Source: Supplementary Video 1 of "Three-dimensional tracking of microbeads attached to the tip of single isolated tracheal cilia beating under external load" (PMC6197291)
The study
The authors isolate cilia from mouse (C57BL/6J) trachea, remove their membranes with detergent and reactivate them with ATP. One end of a cilium sticks to the coverslip; a fluorescent polystyrene bead sits on the free end and is tracked in 3-D, with or without load from a more viscous medium or an optical trap.

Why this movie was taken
It shows the recording method on one cilium before and after the infrared trapping laser is turned on (0 s on the printed clock). Left: the fluorescent bead, split by a prism into two images (blue/cyan, top; red, bottom). Centre: the two superimposed; their average position gives x and y, and their relative displacement gives z (height). Right: simultaneous DIC image of the middle portion of the cilium, focused about 2.5 µm below the bead. The clock runs from -1.2556 to 2.1044 s, about 11 ms per distinct frame. Scale bar 5 µm. Bead size (0.2 or 1 µm) and ATP concentration are not stated for this movie.

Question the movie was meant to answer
How do the bead at the tip and the middle of the cilium move before and after trapping begins?

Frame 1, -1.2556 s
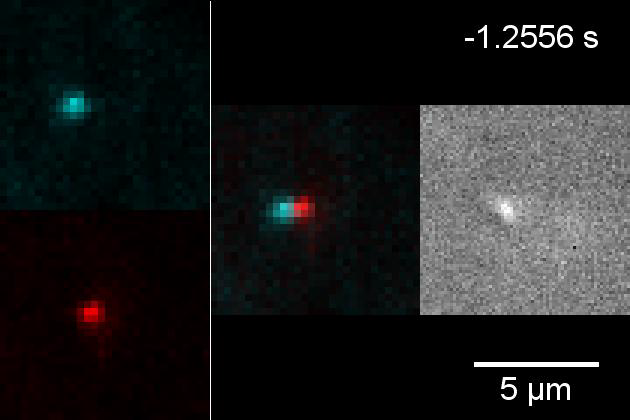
The system is a single mouse tracheal cilium, cut from its cell and stripped of its membrane, leaving the axoneme: in motile airway cilia generally, nine doublet microtubules around a central pair. Dynein arms on each doublet hydrolyse ATP and push the neighbouring doublet along. Nexin links and the basal anchorage resist that sliding and turn it into bending, and switching of dynein activity between sides of the axoneme is thought to produce alternating effective and recovery strokes, which in the airway propel mucus. Here ATP comes from the bath, so any beating must come from the axoneme's own motors and mechanics, without the cell's control. One end is stuck to the glass and the free end carries the bead. The trap will oppose tip movement, testing how tip and shaft respond to load.

At 1.26 s before trapping, the tip is free of trap force. The shaft appears as a compact, slightly elongated DIC spot rather than a long rod, so this portion probably stands steeply and is seen nearly end-on. The bead lies almost directly above it if the panels are registered, which suggests little sideways lean at this instant. Its two images are about 0.7 µm apart, encoding a tip height I cannot calibrate. One frame cannot show beating or the stroke phase.

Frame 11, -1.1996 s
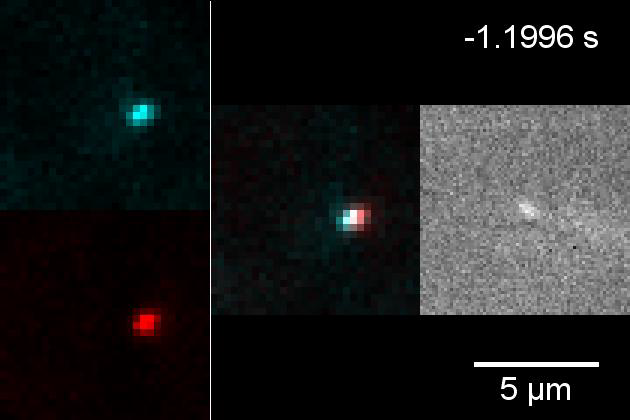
The axoneme makes a directed sweep, the first visible sign that ATP has reactivated it. Its tip travels about 2.5 µm in 56 ms: slow at first (about 20 µm/s), near 60 µm/s mid-sweep, then back below 30 µm/s, as if approaching a turning point. The slow start came with the tip almost above the shaft, so it may follow a pause or reversal near upright just before the recording began, which cannot be checked. Diffusion of a bead this small would rarely carry it so far, so dyneins sliding the doublets are the likely drive; a return sweep would help rule out passing flow.

The middle of the shaft moves the same way but only about 0.9 µm, so the tip, first almost above it, ends roughly 1.4 µm ahead. The shaft has therefore tilted or bent; smaller excursion nearer the anchorage is expected either way. The bead's two images close from about 0.7 to 0.2 µm apart, so the tip also changes height, though the sign is uncalibrated. Effective or recovery stroke cannot yet be assigned.

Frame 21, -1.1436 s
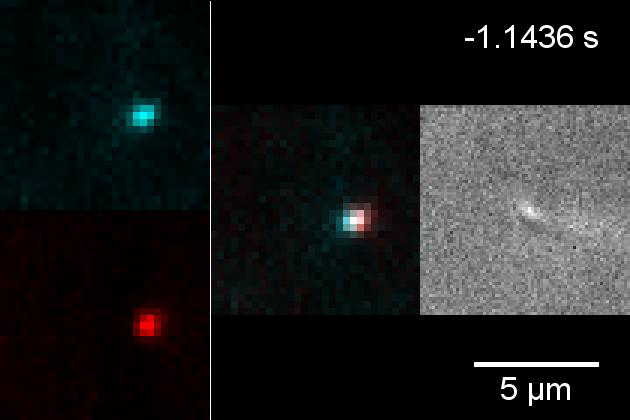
The axoneme has stopped at the end of its sweep, which supports the earlier reading that a turning point was near. Its tip creeps forward only about 0.15 µm, mostly in the first 10 to 30 ms, then stays within about 0.1 µm; its height signal also barely changes. The middle of the shaft stays put too, so the tip remains about 1.5 µm ahead of it and the tilt or bend is held rather than relaxing.

The shaft now shows more clearly as a short streak, with a faint blur running on toward the bead and beyond it. The near part may be distal shaft leaning out of the focal plane, but the part past the tip cannot be, so it is perhaps out-of-focus material nearer the anchorage.

Holding this posture for some 50 ms probably means that dynein force, elastic resistance and drag are nearly balanced before the opposing dyneins take over. Mammalian airway cilia often rest after the effective stroke, but limited ATP could also prolong a turning point, and no return sweep has yet identified the stroke or excluded flow.

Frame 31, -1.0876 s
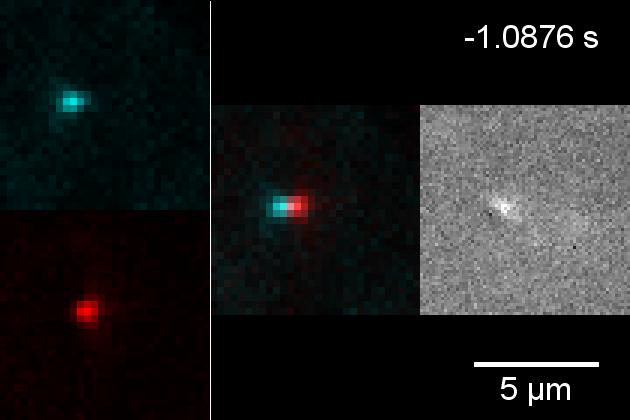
The axoneme has reversed and is sweeping back, so with ATP in the bath and no trap force, it is probably beating on its own motors. Steady flow would not produce this reversal, nor would it easily explain the hold before it.

Reversal begins gently: tip and shaft both move about 0.2 µm in the first 11 ms. The mid-shaft then continues at roughly 20 µm/s, while the tip accelerates from about 20 to 65 µm/s, covering 2.7 µm in all against 1.0 µm for the shaft. The tip's lead falls from 1.5 µm to nearly nothing, so the lean or bend is being undone. The two bead images separate from about 0.2 to 0.6 µm, returning the height signal close to its first value.

Probably the opposing dyneins have taken over, helped by elastic recoil. The tip is near its first recorded position yet still moving fast, so that position may not have been the turning point. Both sweeps peak at similar speeds, so neither can be named effective or recovery.

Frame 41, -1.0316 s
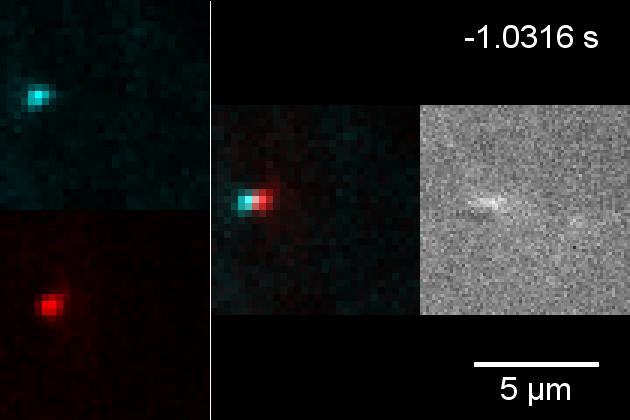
The axoneme completes its return sweep and stops at the opposite turning point, leaning the other way. Its tip continues at about 60 µm/s for the first 11 ms, slows to roughly 40, 20 and then 10 µm/s, and is still for the last 11 ms. The mid-shaft advances about 0.6 µm and also stops, becoming a longer streak, while the tip advances 1.4 µm and ends about 1 µm ahead of it. Dynein-driven bending has therefore passed through near-upright into an opposite lean or bend, and probably stalls as elastic resistance builds.

The full return covers about 4 µm at the tip in roughly 100 ms. The two end postures differ: the lean is smaller here, and the bead images stay about 0.5 µm apart, against 0.2 µm at the other end. Their separation is widest near upright, so a narrower gap probably means a lower tip. This asymmetry could belong to the beat or to tilted anchorage. The first recorded sweep began well inside this range, so its slow start near upright remains unexplained.

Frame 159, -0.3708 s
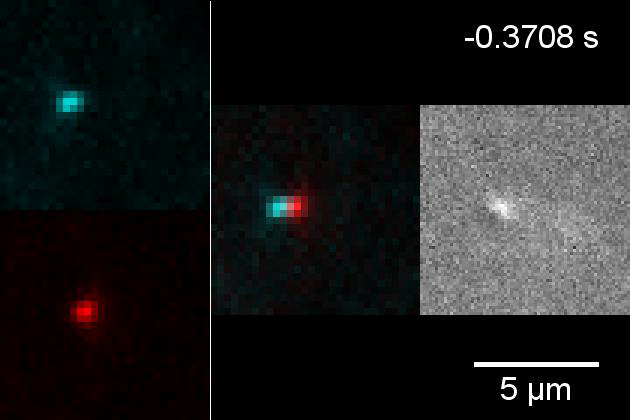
The axoneme keeps beating about 0.37 s before trapping, with amplitude and posture close to those of its first strokes. A beat takes roughly 0.24 s, about 4 Hz, so nearly three fit in this interval. The tip swings about 4.3 µm and the mid-shaft about 1.5 µm; the axoneme is now on its return, near upright, with the bead images 0.6 µm apart.

The tip does not quite retrace its path. At equal positions its two images are about 0.05 µm farther apart on the outward sweep, and it runs about 0.05 µm to one side of the return path, so it traces a thin loop, probably slightly taller outward. The mid-shaft is also about 0.07 µm farther along than expected in each direction, as if the tip trailed it by about 1 ms. This would suit a bend passing from base to tip, but a small timing offset between the two cameras would look the same.

The timing is also asymmetric: the outward sweep averages about 80 µm/s at its fastest over 22 ms, the return about 60, which may mean that the opposing dynein groups deliver unequal drive. A faster, taller sweep suggests the effective stroke, but speed is a poor guide: in isolated, reactivated mouse tracheal cilia at pH 7.0 the effective stroke took longer than the recovery stroke (PMC11312401).

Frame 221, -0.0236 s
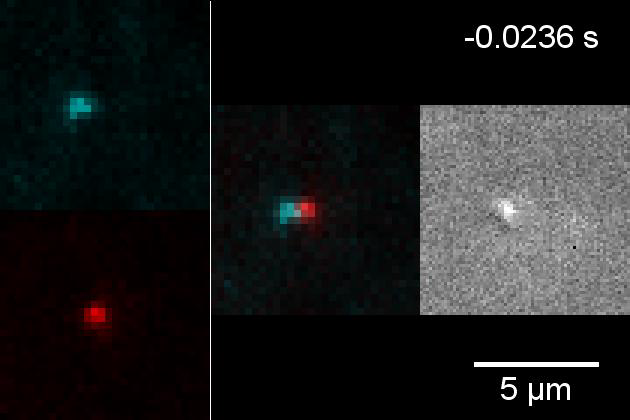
The axoneme's beat remains essentially unchanged just before trapping, so this is a stable unloaded baseline for this cilium. It is still near 4 Hz: similar outward positions recur after about 0.23 s. Over the latest beat the tip swings about 4.6 µm and the mid-shaft about 1.6 µm. The postures also repeat, with the bead images 0.6 to 0.7 µm apart near upright, 0.5 µm at one turning point and 0.1 to 0.2 µm at the other.

The timing asymmetry recurs. The axoneme leaves the turning point and its tip covers about 2.2 µm in 22 ms, averaging about 100 µm/s, somewhat above the previous outward sweep's 85, whereas the return averages near 65 at its fastest. The preceding outward sweep had slowed to about 35 µm/s past upright, so the outward drive seems concentrated early. Dyneins may be assisted there by recoil of the bent axoneme, which had just leaned a little farther than before. The extra speed therefore need not mark the effective stroke, and the narrow loop still lacks a distinct recovery shape that would settle it.

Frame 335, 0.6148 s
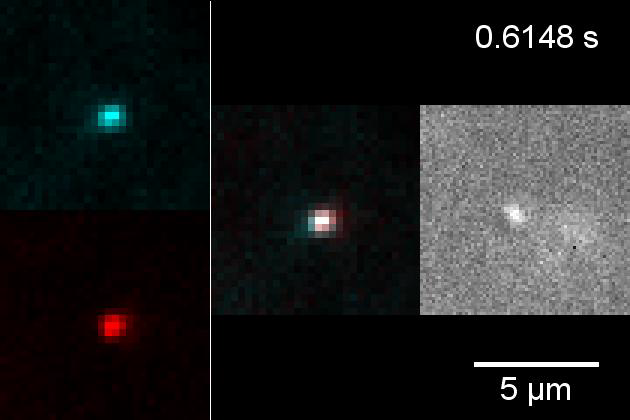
The trap has caught the tip in the middle of an outward sweep, and the axoneme now beats against a nearly fixed end. Around the onset of trapping the tip covers 1.2 µm in 11 ms (about 115 µm/s, roughly twice its usual speed at that position) and then almost stops, so the trap probably pulled it in. The mid-shaft keeps moving outward for another 40 to 50 ms, so dynein drive outlasted the tip's stop. The next reversal begins when an unloaded return was due, so capture did not visibly reset the rhythm, which continues at 0.22 to 0.25 s per cycle.

The bead swings only about 0.5 µm, against 4.6 µm before, and the mid-shaft about 0.4 µm. The mid-shaft's path has also turned by about 40° and now runs partly across the tip's axis. Rigid pivoting about the base would keep both the threefold ratio and the direction, so the shaft is probably bowing between anchorage and trap, although a shift in which segment lies in focus could contribute. The tip stays 0.6 to 0.9 µm to the outward side, so the axoneme no longer passes through upright.

The bead images still vary from about 0.1 to 0.5 µm apart, so height motion is less suppressed than lateral motion, probably because optical traps are generally weaker axially. The speed asymmetry has reversed: the return is now quicker, taking about 35 ms for a stretch that takes 60 to 70 ms outward. Elastic recoil or the trap's own pull may add to the dyneins on that side.

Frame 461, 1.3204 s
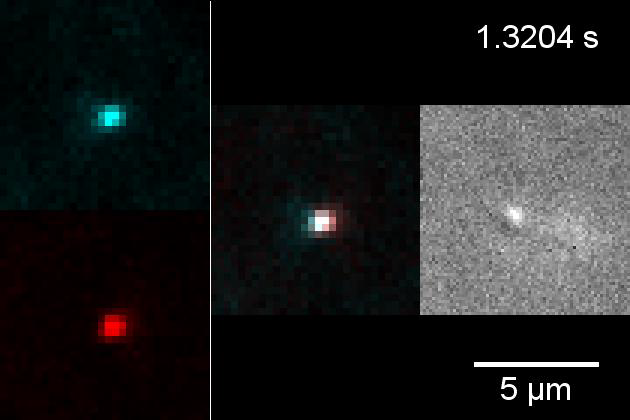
The axoneme keeps beating against the trap without visible fatigue or stalling. Over this further 0.7 s the tip still swings about 0.5 µm and the mid-shaft about 0.4 µm; individual cycles vary from about 0.19 to 0.28 s, the longest coming before 1 s and the later ones settling near 0.21 s. Dynein switching in this cilium therefore does not need a large tip excursion; local sliding, curvature or tension within the shaft may be enough to time it.

Tip and mid-shaft start outward together, take about 45 to 90 ms over most of the swing, pause near the outward end for some 45 ms, then cover the same stretch back in 35 to 40 ms, at up to about 15 µm/s. The return thus stays the quicker stroke under load. The pauses resemble the unloaded turning points, but now the trap probably helps balance dynein force.

The bead images open from about 0.1 to 0.45 µm and close again in step with this motion. The tip therefore probably rises as they part and is drawn down as they close, by bending or tilting. Both attachments hold, since the beat returns to the same posture.

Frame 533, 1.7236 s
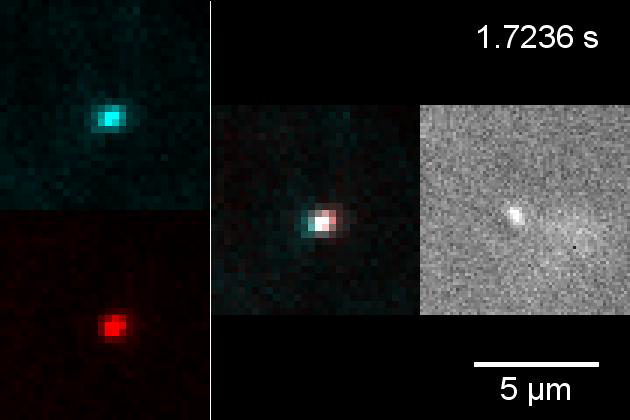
The axoneme is in a steady loaded beat: it still alternates against the trap with the same reach and rhythm, and its mechanical state has not visibly changed over about two beats. The tip swings about 0.5 µm and the mid-shaft about 0.4 µm, nearly in step, and similar postures recur after about 0.2 s. The height signal also repeats, the bead images opening from about 0.1 to 0.45 µm. This argues against progressive loss of ATP, dynein activity or either attachment over the recorded interval.

The two strokes differ under load. From its drawn-down posture the tip moves outward over roughly 110 ms, then returns in about 70 ms, peaking near 12 to 15 µm/s. This faster stroke points to the return side, whereas the faster unloaded sweep was outward, although both bring the tip down. The speed difference has therefore switched sides, so it cannot simply reflect one stronger dynein group. Recoil of the bowed axoneme or the trap's pull toward that side is a likelier cause, and the movie cannot separate them. The pause is clearest at the drawn-down end; the hold I described at the outward end is much shorter here, so it probably varies between beats.

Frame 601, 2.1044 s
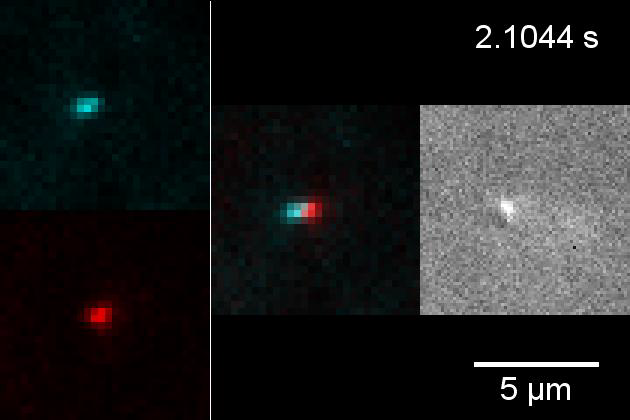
The axoneme is free again: between 1.8804 and 1.8916 s its tip leaves the held position, because the trap was switched off or the bead escaped. The bead still moves with the shaft, so the cilium kept its bead and anchorage. The last loaded beat had been smaller, with the tip swinging about 0.3 µm instead of 0.5, and release came from its drawn-down, return-side posture.

The first free movement continues toward the return side: about 1.3 µm in the first 11 ms (120 µm/s), then slowing to roughly 50 and 25 µm/s. Earlier returns never exceeded about 75 µm/s, so elastic energy stored in the bowed shaft probably added to dynein force and was quickly spent.

The tip then swings about 3.9 µm and the mid-shaft 1.3 µm, restoring the threefold ratio and opposite leans, and passes between turning points in about 0.1 s, as it did before trapping. Such immediate recovery suggests the trap limited movement without lasting damage to motors or links.

When the free tip passes the held lateral position, its bead images are 0.5 µm apart, against about 0.2 µm just before release. This supports the trap having held the tip lower. The axoneme is now near upright on its next return sweep.

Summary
A demembranated mouse tracheal axoneme, held to glass at one end, beats with bath ATP alone. Dyneins slide neighbouring doublets, basal anchorage and links turn sliding into bending, and drive probably alternates between opposing dynein groups.

From -1.26 to 0 s the free tip swung about 4.2 to 4.6 µm and the mid-shaft about 1.5 µm, passing through near-upright (-1.0876, -0.3708 s) into opposite leans. Periods were 0.21 to 0.26 s, near 4 Hz. Outward sweeps (80 to 100 µm/s over 22 ms) outran returns (55 to 70).

At about 0 s the trap caught the tip during an outward sweep: it jumped 1.2 µm in 11 ms and almost stopped, while the mid-shaft moved on for another 40 to 50 ms. Until about 1.885 s the axoneme kept alternating, with the tip moving only about 0.5 µm and the mid-shaft about 0.4 µm, probably by bowing between two held ends. After one smaller beat the tip came free, and large swings resumed by 2.1044 s, so the load caused no obvious lasting damage.

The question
The movie answers this clearly for lateral movement in one cilium, and partly for height. Before trapping, tip and middle swing along the same axis and nearly in step, with the tip travelling three times farther (-1.2556 to -0.0236 s). After trapping, the tip's swing falls about ninefold and the middle's three- to fourfold, so they become similar (0.6148, 1.3204, 1.7236 s). The middle's path also turns by about 40°, partly across the tip's axis. The rhythm persists in every loaded cycle, and capture did not visibly reset it.

Height changes continue under load, the bead images opening from about 0.1 to 0.45 µm, but lack calibration. The mid-shaft is seen in one focal plane, so bowing is inferred. Force cannot be calculated without trap stiffness.

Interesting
1. Loaded cycles average about 0.22 s, against about 0.245 s free, and vary from about 0.18 to 0.28 s, mostly shorter after 1 s. Clamping the tip may slightly hasten dynein switching, or the laser may warm the axoneme. Persistence of the rhythm is certain here; the frequency change is doubtful with so few beats. Longer records, varied laser power and a laser focused beside the bead would separate these.

2. The free tip traces a narrow loop, probably slightly taller and certainly faster outward, yet under load the return becomes the quicker stroke (about 35 ms against 45 to 90 ms for the same stretch). The asymmetry therefore depends on load as well as on the dynein groups; trap pull or shaft recoil may explain the switch. Speed alone should not name the effective stroke, which in isolated mouse cilia can be slower than recovery at pH 7.0 (PMC11312401). Another cilium in this study (Supplementary Video 2) bends from the glass toward its free end, whereas here any delay from mid-shaft to tip is only about 1 ms and could be camera timing. Faster synchronised imaging at several heights, with the trap centred at different places, would test this.

3. On release the tip moved at about 120 µm/s for 11 ms, against at most 75 in earlier returns, then slowed quickly, so the bowed shaft probably stored elastic energy. This is one event, so confidence is low. Repeated releases at chosen phases, with and without dynein inhibition by vanadate, would separate recoil from motor force.

